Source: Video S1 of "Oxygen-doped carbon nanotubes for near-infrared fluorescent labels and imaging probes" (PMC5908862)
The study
The authors make oxygen-doped single-walled carbon nanotubes by treating a thin nanotube film with UV light and ozone in air, measure their optical properties, and try them as near-infrared fluorescent labels in an immunoassay and as imaging probes in live mice.

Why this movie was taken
It belongs to the imaging of mouse digestive organs after the nanotubes were given by mouth. The mice are hairless BALB/c nu/nu females, 6-8 weeks old, imaged from outside the body. The single greyscale panel appears to overlay near-infrared nanotube fluorescence (the sharply bounded region, brighter where signal is stronger) on a white-light view of the body. The methods give 980 nm excitation, an InGaAs camera with a 1080 nm filter and 200 ms exposures. The related still figure was taken 5 min after oral dosing; the start time of this movie, the frame interval, the scale and how it differs from Videos S2 and S3 are not stated.

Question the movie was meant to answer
Where in the abdomen is the swallowed probe seen, and does the shape, position or brightness of its signal change over time?

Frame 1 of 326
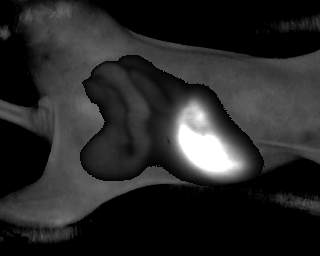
The swallowed nanotubes have probably reached both the stomach and the small intestine. If this is a belly view, as the anatomy suggests, the strongest signal lies in the mouse's left upper abdomen, where the stomach sits. Tailward of it, much fainter curved bands fold across the abdomen like probe-filled bowel loops, so some of the dose has probably already passed the pylorus. The rounded lobe near the left flank could be another loop or several overlapping ones; one view cannot settle which.

In the mammalian gut, interstitial cells of Cajal pace slow electrical waves in the smooth muscle, and enteric neurons help decide whether those waves become contractions. The stomach mixes its contents and empties them in portions through the pylorus, and the intestine then segments and propels them. The nanotubes are probably not digested and so act as a tracer of the lumen, although their brightness depends on tissue depth as well as amount.

Within the stomach, a crescent of dense probe borders a dimmer patch toward the midline, which suggests uneven filling or mixing. The crescent is saturated, so small changes there may be hidden. The movie can now test whether these compartments contract or pass contents onward; one frame shows only their distribution.

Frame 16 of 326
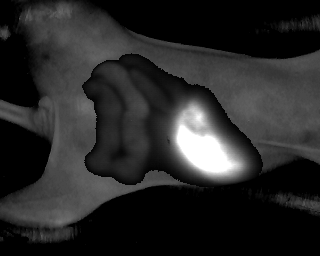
The small intestine is moving probe-laden fluid out of the rounded lobe near the left flank. The indentation on the lobe's tailward side fills within about the first nine frames as the neighbouring limb of bowel widens toward the right flank, while the lobe shrinks and flattens. Then the strongest limb, slender beside the lobe at the start, widens and brightens there. A new bulge pushes out toward the flank, separated by a narrowing from what remains of the lobe. The lobe now looks like a hairpin bend joining two folded bands.

Circular muscle has probably squeezed the lobe's contents around the bend into the tailward band, while the strongest limb behind it relaxes and refills. This order, emptying ahead and refilling behind, fits a propulsive contraction rounding the bend better than segmentation in place. The connection is inferred from one view, so the downstream direction is only probable.

Breathing or a body shift would move the organs together, yet the stomach only flickers headward and tailward between frames. Its saturated crescent could hide weak mixing or a small amount of emptying.

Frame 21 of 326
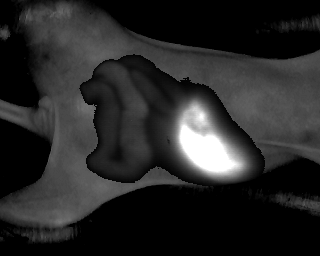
The contraction seems to carry on around the hairpin bend near the left flank. The narrowing between the bulge and the rest of the lobe disappears as the bulge flattens into a broad curve, so that stretch has probably relaxed. At the same time the hairpin's tip draws in slightly, and the tailward band begins to narrow just beyond the bend.

At the opposite end of this band, toward the right flank, the bowel pushes out tailward as a sharper knob, with a notch beneath it. Circular muscle is probably squeezing behind the fluid while the far end accepts it. That order fits a short propulsive wave passing the bend, although the narrowing is shallow and the knob could also be a loop swinging into view.

The stomach shifts headward and back from one frame to the next, its crescent and dimmer patch moving together while the body outline stays put. That suggests displacement by breathing rather than gastric contraction, and emptying remains undetectable.

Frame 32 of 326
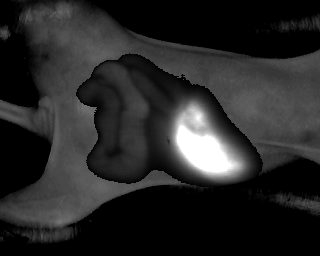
The small intestine now squeezes the tailward band at two places. By about frame 27 a notch beneath the right-flank knob and a narrowing just beyond the hairpin bracket a bulging middle stretch, and the narrowing beside the hairpin is deepest near frame 30. Paired constrictions around a distended segment are what segmentation would produce. By the end the hairpin-side narrowing is already easing.

Toward the right flank, the knob swells tailward into a longer, rounded lobe. Because it widens as well as lengthens, filling now looks more likely than simple swinging of the loop, though a bend rotating into view could contribute. Relaxed circular muscle there is probably receiving fluid from an adjoining segment.

The hairpin itself stays open: its tip pushes out and draws back once, and the cleft between its limbs ends farther from the flank. This fits fluid shifting to and fro past the narrowed neck.

The stomach keeps shifting back and forth, its crescent and dimmer patch keeping their shapes, as breathing would cause; saturation still conceals any modest emptying.

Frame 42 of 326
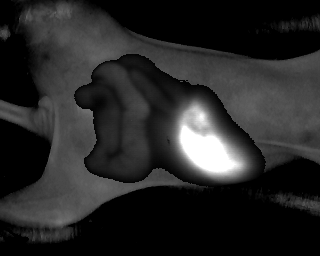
The small intestine now narrows at the far end of the tailward band. Toward the right flank, the swollen lobe becomes a slimmer finger with an indented neck; it lengthens tailward first, and the neck becomes distinct later. The lumen dims where the finger joins the band, so circular muscle there has probably begun to squeeze, displacing fluid both into the finger and back along the band. A loop bending out of view could give a similar dimming.

Before this, the narrowing beside the hairpin eases and a very shallow dent in the band's outer edge shifts toward the finger, ahead of the dimming at its base. A weak wave running from the bend to the finger would produce this order; separate local squeezes remain possible because the dent is so slight.

Near the left flank, the hairpin loses its rounded profile: its flank side flattens and a blunt corner pushes tailward. With the neck reopened, fluid has probably shifted to the tip.

The stomach shifts with breathing, which cannot explain movement at these separate bends. Its crescent and dimmer patch keep their shape, with no gastric contraction visible.

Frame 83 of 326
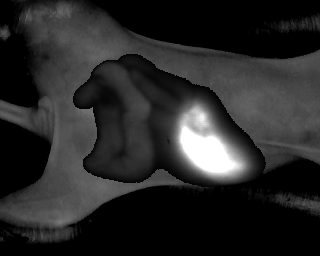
The small intestine sends a faint contraction back along the tailward band. Between about frames 50 and 64 a shallow dent leaves the base of the right-flank finger and reaches mid-band, and the lumen dims in the same order. It runs toward the hairpin, opposite to the opening transfer, so it was probably a weak retrograde or mixing wave. It fades mid-band, and near the left flank the hairpin changes only slightly, the dark end of its cleft fading.

Toward the right flank, the notch on the finger's outer side fills as the finger tilts, reopens, then fills again. The lumen at its base stays dim and the dim stretch broadens along the band, so probe has probably been squeezed out of it, or that wall has turned deeper. The repetition suggests slow-wave-paced contractions; without a frame interval, the rhythm cannot be compared with the pacemaker rate.

The stomach moves as a whole with breathing. Once that fast shift is discounted, the tailward margin of the patch near the midline also draws in and out slightly, about every 12 frames. It could be a weak antral contraction or pressure from neighbouring bowel. Emptying remains undetectable.

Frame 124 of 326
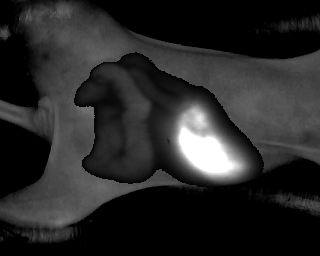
The small intestine repeats its weak wave, and the segment toward the right flank then relaxes and refills. Between about frames 93 and 102 a shallow dent again leaves the finger's base and moves toward mid-band, then disappears before reaching the hairpin. The direction matches the previous faint wave, so this stretch seems to favour brief contractions toward the bend.

The slim finger broadens gradually into a blunt wedge as its neck widens, and the lumen where it joins the neighbouring loop brightens, leaving the dim stretch mainly farther along the band. Circular muscle at the neck has probably released, letting probe-laden fluid back in. This weakens the idea that the wall there had simply turned deeper, although a rotating loop could still contribute.

After the wave, the band's outer edge straightens and the hairpin keeps its blunt corner and open bend. Such small, short waves probably mix the contents more than they carry them onward.

The stomach's crescent keeps its form, while the margin of its midline pool continues its slight in-and-out movement. That keeps weak antral contraction possible; no emptying can be detected, though saturation could hide a small loss.

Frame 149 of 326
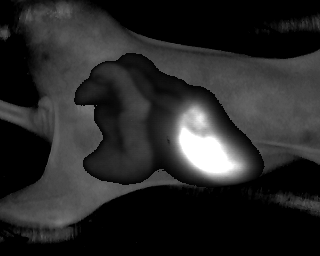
A much stronger constriction now travels along the tailward band of small intestine. The lumen first dims beside the right-flank finger, then the band's outer edge caves in there. That indentation moves toward the left flank, reaching mid-band as the edge behind it returns. A fixed squeeze would not shift this way, and a swinging loop explains the sequence less well.

Circular muscle is probably contracting in a moving ring while muscle behind it relaxes. Ahead of the ring, the hairpin's tailward end becomes rounder and the dark end of its cleft fades, which fits fluid being pushed into the bend. In peristalsis, enteric reflexes typically contract muscle behind the contents and relax it ahead. This ring follows the same path as the two faint waves before it and runs against the opening transfer around the bend. It is therefore probably retrograde, unless the two limbs are not joined there.

The stomach shows no comparable contraction or detectable emptying.

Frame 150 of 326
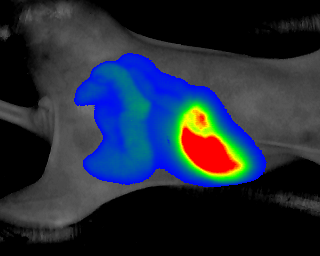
The gut does not visibly move over this single frame beyond a breath-sized nudge. The tailward band keeps its mid-band indentation, the hairpin stays rounded and the stomach keeps its outline, so the travelling contraction is caught at the same point. Only the display of nanotube intensity changes, so the apparent jump in contrast is not new filling or emptying.

The new scale makes the existing probe distribution easier to read. Within the intestine, the limb nearest the stomach carries the strongest signal, peaking at an angular bend, while the indented tailward band is weaker. This fits a filled limb beside a partly squeezed one, although a deeper band would also look dimmer.

In the stomach, the patch toward the midline has a stronger core, separated from the crescent by a weaker seam. It may be a pool in the antrum, with a fold or food between. The seam's persistence argues against a deep antral contraction, though weak ones at the pool's margin remain possible. The crescent still looks saturated, so emptying remains untestable there.

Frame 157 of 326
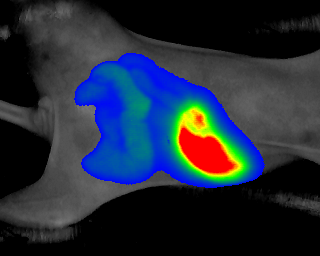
The contracted stretch of the tailward band is probably relaxing and refilling. Its mid-band indentation becomes shallower and the lumen beside it brightens slightly, while the stretch nearer the right flank stays dim. The hairpin's tip moves a little tailward and its bend stays wide. Circular muscle has probably loosened at the caved-in site, letting some probe flow back; the ring has not visibly continued into the hairpin, so the contraction may have faded mid-band.

On the headward side of the strongest limb, a short segment toward the right flank becomes more distinct. The dip between it and the stomach region fills as the neighbouring shoulder flattens. This fits local filling or a shifting loop; it could include duodenum, but no bolus is seen leaving the stomach.

The stomach shifts quickly tailward, returns partway and shifts again, as breathing would cause. The midline core only fluctuates slightly, without a travelling gastric constriction or measurable emptying.

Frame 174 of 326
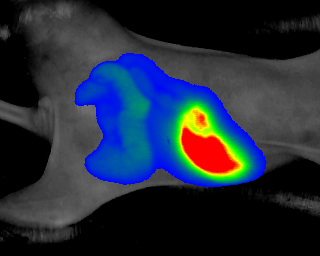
The tailward band of small intestine first goes on relaxing, then squeezes again at its mid-band site. Until about frame 171 the indentation stays shallow, the lumen beside it brightens and the hairpin's tip lies slightly farther tailward. Within the last few frames the outer edge caves in, the lumen dims sharply and the tip pulls back toward the head, while the right-flank finger stays put. The adjoining limb nearer the stomach brightens slightly.

Circular muscle has probably tightened and shifted some fluid around the bend, perhaps with longitudinal muscle shortening the tip. Because the squeeze returns at the old site without a visible approach along the band, it looks like a new local contraction rather than the same ring moving on.

Headward of these loops, the dip between the right-flank segment and the stomach region reopens, so its earlier filling was temporary and fits a shifting loop or brief refilling better than sustained gastric outflow.

The stomach swings headward and back repeatedly, as breathing would cause. Its midline core only fluctuates; no deep antral wave or emptying is detectable.

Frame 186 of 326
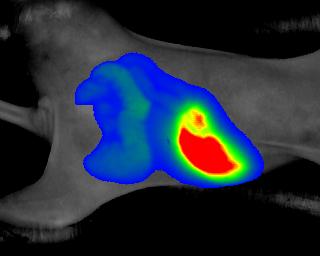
The small intestine's mid-band squeeze tightens to a peak near frames 177-178, then partly eases. The lumen there nearly darkens, the hairpin's tip pulls in toward the head, and beside the finger's base the outer edge bulges tailward as a small pocket brightens. The squeeze has probably displaced probe both ways, into the hairpin's broad bend and back into the pocket near the right flank, where circular muscle has relaxed enough to hold it.

Afterward the indentation becomes slightly shallower and the tip extends tailward again, to just past its position at the start of this interval. The pocket remains. The ring itself has not visibly advanced, so this looks like a brief local contraction on top of a sustained narrowing, as segmentation would produce.

The stomach alternates headward and tailward from frame to frame, as breathing would cause, and this is too small to explain the tip's retraction. The dip beside the right-flank segment changes little. The midline core only fluctuates and the crescent keeps its shape: no deep gastric contraction or outflow is detectable.

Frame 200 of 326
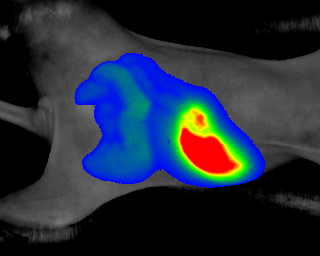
The small intestine is almost quiet and keeps its mid-band squeeze. The deepest indentation stays put, and the weak pocket beside the right-flank finger persists with its edge almost unchanged. The lumen at mid-band brightens only a little. Circular muscle there is probably holding a sustained partial narrowing, with the pocket's contents retained between it and the finger's base; no new ring is seen travelling along the band.

Near the left flank, the hairpin's tip creeps slightly tailward. Modest filling of the bend or relaxing longitudinal muscle could do this, and since the stomach merely shifts to and fro with breathing, passive displacement is a weaker explanation. A loop can still slide within the abdomen.

The stomach's crescent and seam keep their shape and its midline core only fluctuates. The slight, slow movement of the pool's tailward margin goes on, so weak antral activity remains possible, while emptying is not detectable.

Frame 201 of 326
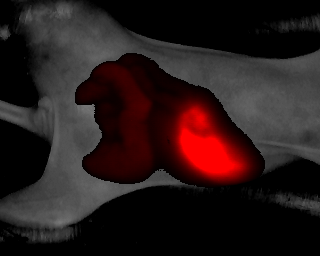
The gut does not visibly move over this single frame: the mid-band squeeze, the hairpin near the left flank and the right-flank finger all keep their shapes. Only the display of nanotube intensity changes, so the apparent darkening of the bowel is not emptying.

The new rendering makes the imbalance between compartments plainer. The stomach still dominates the detected signal, while the intestinal loops are faint. This fits a gastric reservoir that has so far released only part of the dose, although bowel depth and the display scale prevent a measured ratio.

Within the squeezed tailward band, the lumen stays dimmest toward the hairpin and beside the finger's base, with a weak pocket between. Probe is probably trapped between two narrowed stretches, as segmentation could produce, but gaps between overlapping loops could look similar. The stomach's midline pool remains separated from the crescent by its weaker seam, and the crescent still looks saturated, so modest emptying remains untestable there.

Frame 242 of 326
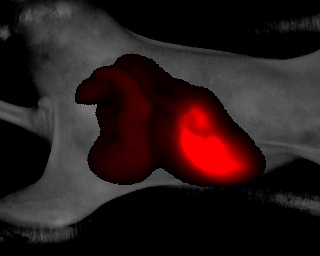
The small intestine squeezes the tailward band again, in two steps. The mid-band narrowing first deepens near frame 216, as the right-flank finger slims slightly. Contraction is then strongest beside the finger near frame 220, when the weak pocket empties and the outer edge cuts in sharply. This edge soon recovers while the mid-band indentation deepens once more near frame 226, then eases. The second step fits another brief contraction moving toward the left flank, like the earlier one, although successive local squeezes are possible. The pocket's loss supports real lumen contents over a gap between overlapping loops.

The hairpin responds later: its tip pulls back headward, partly returns, then retracts as the lobe fills into a rounded shape. At the opposite end of the strongest limb, the right-flank bend narrows, dims and draws inward in the same late step. Circular muscle there has probably displaced fluid along the limb into the hairpin, while longitudinal muscle may have shortened the loops.

The stomach's crescent and midline pool stay intact. Only the pool's tailward margin moves slightly and rhythmically; emptying is not detectable.

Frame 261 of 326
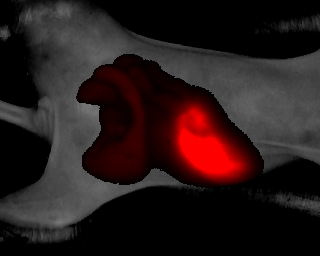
The small intestine now sends a propulsive contraction along its strongest limb, the one nearest the stomach. The limb first narrows close to the right flank, and the narrowing then advances steadily past the angular bend toward the left flank, erasing that bend and turning a broad limb into a slender, curved tube. Behind it, the limb near the right flank thickens again. Ahead, the hairpin first fills and rounds, then its tip pushes tailward, so circular muscle is probably driving probe-laden fluid into the bend. Rotation of the loop could narrow its profile, but explains this ordered advance less well.

The waves in the tailward band also ran toward the hairpin. If the bend joins these two limbs, they cannot both have moved downstream. This contraction is the broader and more complete, which supports the reading that the band's waves were retrograde or local.

Headward loops near the right flank become more lobed, perhaps segmenting or shifting. The stomach shifts with breathing, with no deep gastric contraction and no measurable emptying.

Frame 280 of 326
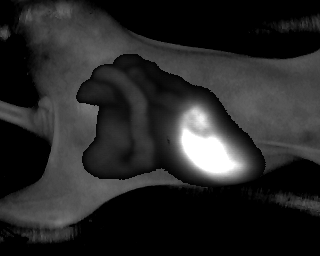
The contraction in the small intestine's strongest limb reaches the hairpin, and its contents now seem to round the bend. The narrowing advances toward the left flank, leaving a slender tube of nearly even width and a dark cleft that reaches deep into the hairpin. The bend's flank side then flattens and draws inward, while the squeezed tailward band brightens and widens from the hairpin end; its indentation pushes tailward mainly late in the interval.

Circular muscle has probably driven probe-laden fluid through the bend into relaxed bowel beyond. The shapes closely resemble those of the opening frames, so the movie has now caught the same transfer twice. This strengthens the case that the bend joins the two limbs and that downstream runs from the strongest limb into the tailward band. A retrograde surge remains possible.

Behind the narrowing, the limb's angular bend returns as if that stretch is relaxing. The stomach shifts with breathing and its pool margin keeps its slight rhythm, without a deep contraction or measurable emptying. The change of display within this interval is not a change in filling.

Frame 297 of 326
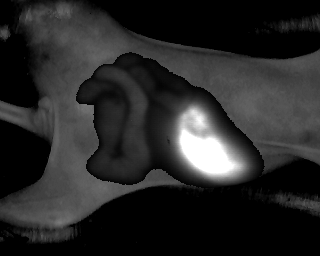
The small intestine carries the contraction around the hairpin and into the tailward band, moving probe-laden fluid back toward the right flank. The bend's tailward tip draws in first. The band then narrows just beyond the bend, where its outer edge caves in most clearly late in the interval, while its earlier indentation nearer the right flank fills and bulges tailward. Circular muscle behind the fluid is probably contracting as the bowel ahead accepts it, a peristaltic order that makes a retrograde surge less likely and strengthens the proposed downstream direction. A shifting loop could still add to the outline change.

Behind this wave, the strongest limb widens again near the left flank and the bend bulges beside the stomach. Its muscle has probably relaxed and is refilling from upstream, although some backflow from the bend is possible.

The stomach shifts with breathing, its crescent and midline pool intact. The pool's tailward margin still moves slightly in and out, which could be weak antral activity; emptying remains undetectable.

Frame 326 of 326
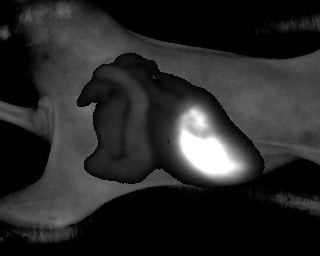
The wave in the tailward band of small intestine seems to stall or fade, and the bowel returns to local reshaping. The hairpin's tip pushes slightly tailward early on and then holds, while the bend bulges toward the stomach and narrows the gap between them. Circular muscle there has probably relaxed, with probe-laden fluid refilling the bend. The outer edge just beyond it stays caved in, easing slightly without visibly advancing. The finger near the right flank shrinks from about frame 310 and becomes slim and pointed near the end instead of filling, so my peristaltic reading holds for the bend but not for delivery into the finger. Its wall probably contracted, though it could be turning away.

Headward, the dip between the right-flank segment and the stomach region reopens abruptly as a sharp notch at the end, probably a loop shifting or emptying.

The stomach's crescent and midline pool persist. Across the movie, the intestine visibly moves its contents, while the stomach acts mainly as a reservoir, with at most a weak rhythm at the pool's margin and no detectable emptying.

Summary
The swallowed nanotubes trace the gut lumen, probably filling the stomach and folded small-intestinal loops. Frame numbers serve as times because no interval is given. Two similar propulsive transfers were caught. The movie opens with fluid leaving the hairpin near the left flank for the tailward band (frames 1-21). At frames 242-297 a narrowing passed along the strongest limb, reached the hairpin and was followed by filling and then narrowing of that band, before stalling or fading by frame 326. Between them, weaker waves ran the other way, from the right-flank finger toward the hairpin: faintly near frames 50-64 and 93-102, strongly near 140-149, and again near 220-226. Local narrowing and refilling continued throughout, as segmentation would produce.

Circular muscle probably drove these changes. In mouse intestine, cells of Cajal pace propagating contractions and enteric nerves group them into clusters (PMC7817771). The stomach mainly shifted with breathing. The tailward margin of its midline pool also moved slightly, about every 12 frames, which may be weak antral contraction. Emptying was not detectable.

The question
The movie answers this partly. Location is fairly clear: if this is a belly view, the strongest signal lies in the left upper abdomen, probably in the stomach, with weaker signal in intestinal loops tailward (frame 1). Intestinal shape and local position clearly change: compare the rounded left-flank lobe in frames 1 and 270 with the blunt corner in frames 83 and 326. Local brightness also changes with narrowing and refilling, as at mid-band between frames 140, 178 and 288. Total brightness and gastric emptying remain unanswered because the crescent is saturated and tissue depth matters. Its saturated area falls about 3% while the wider stomach signal grows about 2%, which could be slight redistribution. Display changes at frames 150, 201 and 269 do not represent filling or emptying. Rates are unknown.

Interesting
First, the large transfers ran around the hairpin into the tailward band, while at least four smaller waves in that band ran toward the hairpin. If the bend joins the limbs, the bowel may alternate forward and retrograde contractions. My confidence is good for the motion, moderate for the connection because the transfer was seen twice. Timed imaging with anatomical loop mapping, then enteric nerve blockade, would test this.

Second, the slight rhythm at the midline pool's margin differed from the breathing-related movement of other stomach edges. It moved only about 2% of the crescent's length, with no visible travel. It could be antral contraction, pressure from neighbouring bowel or an unresolved breathing effect. My confidence is moderate in the movement, low on cause. Faster, unsaturated imaging with a breathing trace would help separate these.

Third, a weaker seam persistently separated the midline pool from the crescent. It might mark a wall fold, food, or the limiting ridge between forestomach and glandular stomach. I am confident of its persistence, but not its identity. Imaging the excised stomach before and after opening, with histology, could decide.

